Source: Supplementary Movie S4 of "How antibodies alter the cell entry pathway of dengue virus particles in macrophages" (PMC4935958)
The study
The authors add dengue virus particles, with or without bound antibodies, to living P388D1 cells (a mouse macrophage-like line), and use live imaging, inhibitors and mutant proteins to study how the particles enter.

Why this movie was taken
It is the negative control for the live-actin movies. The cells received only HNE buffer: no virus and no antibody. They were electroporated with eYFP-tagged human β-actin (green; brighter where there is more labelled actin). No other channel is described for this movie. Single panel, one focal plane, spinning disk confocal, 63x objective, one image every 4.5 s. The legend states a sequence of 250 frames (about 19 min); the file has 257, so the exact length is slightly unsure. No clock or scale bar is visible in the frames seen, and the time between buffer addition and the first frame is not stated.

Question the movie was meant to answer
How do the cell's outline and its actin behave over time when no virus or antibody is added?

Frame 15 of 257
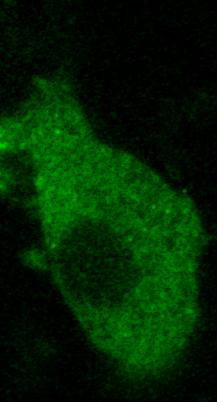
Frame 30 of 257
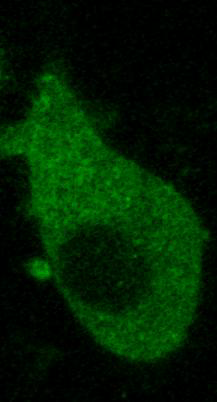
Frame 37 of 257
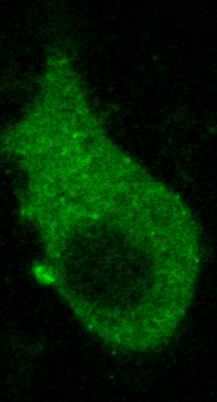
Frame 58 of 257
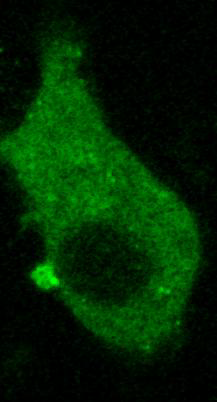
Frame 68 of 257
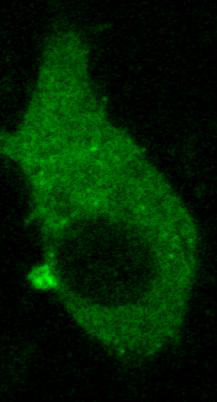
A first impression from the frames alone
Long-lived actin-rich lobe stays almost fixed on the field and remodels without visible uptake, then fades. Seen: a faint body becomes the most actin-rich structure in the cell by about frame 58. It alternates between patches, filled masses and rims until about frame 191, then fades to a remnant. Its position changes little while the nucleus and flank shift beside it. Cytoplasmic label is not lower when the lobe fades, so bleaching alone does not explain the loss. Known: macrophage ruffles and cups usually resolve in a minute or a few minutes. Inference: this may be a substrate-anchored fold or retained bleb, a stalled cup on unlabelled debris, or a migrasome-like or neighbour-derived body stuck to the membrane. It matters because a virus-free control holds a persistent cup-like actin body.

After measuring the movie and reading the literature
One macrophage keeps a bright actin knob 13-14 minutes
In one macrophage-like cell given only buffer, a small knob on the cell's side became rich in actin, kept reshaping almost on the spot for about 13-14 minutes and then dimmed within about a minute, for reasons the movie cannot settle.

What cannot be tested comes first: with one label, one plane and one mock cell, neither the cause of this structure nor its frequency can be decided. What follows concerns one lobe in one cell.

Macrophages probe their surroundings even when nothing is added, and the source paper uses this buffer-only movie to show that such activity stays modest. Beside the nucleus of this cell a small lobe behaves differently from the rest of the edge. A faint body is already there in frame 1, nearly separate from the flank; the dip between them fills by about frame 26. It becomes the most actin-rich structure, near 2.9 times cytoplasm around frame 105, and stays bright for 12.8 to 14.0 min depending on the threshold. Patches, masses and rims alternate. It then fades stepwise, the last large step taking 68 s, with a weak rebound. Cytoplasmic label rises, so bleaching is not the cause.

The lobe is not fixed throughout: it shifts about 18 pixels around frames 25-33. Afterwards it ranges 7 pixels while the nucleus ranges 17-23. The blurred background fiducial ranges about 9 pixels, so small drift is possible.

Gain, rearrangement and loss suggest a live structure of this cell, either a stalled cup on an unseen particle or a retained fold; this is inference. One measurement speaks for a focus contribution: the nucleus/cytoplasm ratio is low during most of the bright period. The timing does not match closely, since the lobe was already bright at frame 49 with a high ratio and faint at frame 241 with a low one. I give focus 15%.

Among three virus movies tracked, none gave an equally long edge track; the longest were 4, 57 and 21 frames. But S3 and S6 also hold long bright tracks inside the cell mask, up to 131 and 128 frames, which were not sorted into body and ruffle. The contrast is therefore weak, and I do not claim that the lobe is unique.

The paper reports general constitutive activity in controls. Its whole-cell ratio does not isolate this lobe, and localised protrusions were counted only with virus. The nearest published result I opened is the actin cuff on frustrated phagosomes, stable for at least 90 min; slow CR3 phagocytosis takes 10-25 min and can stall. This is at most a modest new case of that kind. Its use is a caution: local protrusion counts would benefit from mock cells. The paper's whole-cell conclusion is untouched.

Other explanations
1. Focus or section change contributing to the rise and fall, about 15%. For: single plane; nucleus/cytoplasm ratio is 0.26-0.30 in frames 1-49, 0.15-0.20 in frames 65-193, 0.25-0.28 at 209-225, roughly following the lobe. Against: the lobe is already 2.5 x cytoplasm at frame 49 when the ratio is still 0.26; it has dropped to 1.66 by frame 193 with the ratio still 0.20; and at frame 241 the ratio is back to 0.19 with the lobe faint. Nuclear area could not be measured in early and late frames.
2. Detached or neighbour-derived body, about 10%. For: nearly separate early. Against: later gain of label with continuity to the flank; not proved without photobleaching.
3. Retained bleb without particle, about 4%. Against: blebs normally retract in a minute or two (established knowledge).
4. Bleaching or display scaling, about 1%. Against: cytoplasm rises as the lobe fades.
Stage drift may contribute several px to the lobe's track but does not explain the nucleus moving the opposite way in y.

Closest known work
Nearest: PMC5897098 (opened, passages): F-actin cuff at frustrated phagosomes on Candida hyphae, lasting at least 90 min with turnover. Same: long-lived, locally held actin. Differs: a visible large target.
PMC7948798 (opened, passages): FcgammaR cups in 2-3 min; CR3 sinking phagocytosis in 10-25 min, which can stall. Same: time scale. Differs: known red-cell targets.
PMC8355319 (opened, passages): ruffles that seem to close but retract under PI3K inhibition. Differs: drug-treated and quick.
PMC12111861, PMC7616836, PMC4823870: openings only; frustrated-phagocytosis waves, stalled-wave cups, constitutive macropinocytosis.
PMC4935958 (source): general constitutive activity.
Left as new: only that one such lobe occurs in one buffer-treated P388D1 cell with no target seen.

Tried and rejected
Stationary-pixel test in other movies: picked up brighter cell bodies, giving runs up to the whole movie; not used for comparison. A check: excluding objects inside the body split the known lobe into 35-, 30- and 24-frame pieces; not used. A check returned plots but no numbers and a check crashed after two movies; rerun as 30, 31 and 39. The revised tracker found the lobe as one 187-frame track, but the lobe's own inside-body fraction is 0.55 against a cut-off of 0.7, so similar merged structures could be lost elsewhere; thresholds also differed (1.8 then 1.5) and zoom differs. The outside-body area in a check is noisy and unused. No pixel size, so no micrometres. Eight searches gave no paper describing this structure; Flannagan et al. was not found.

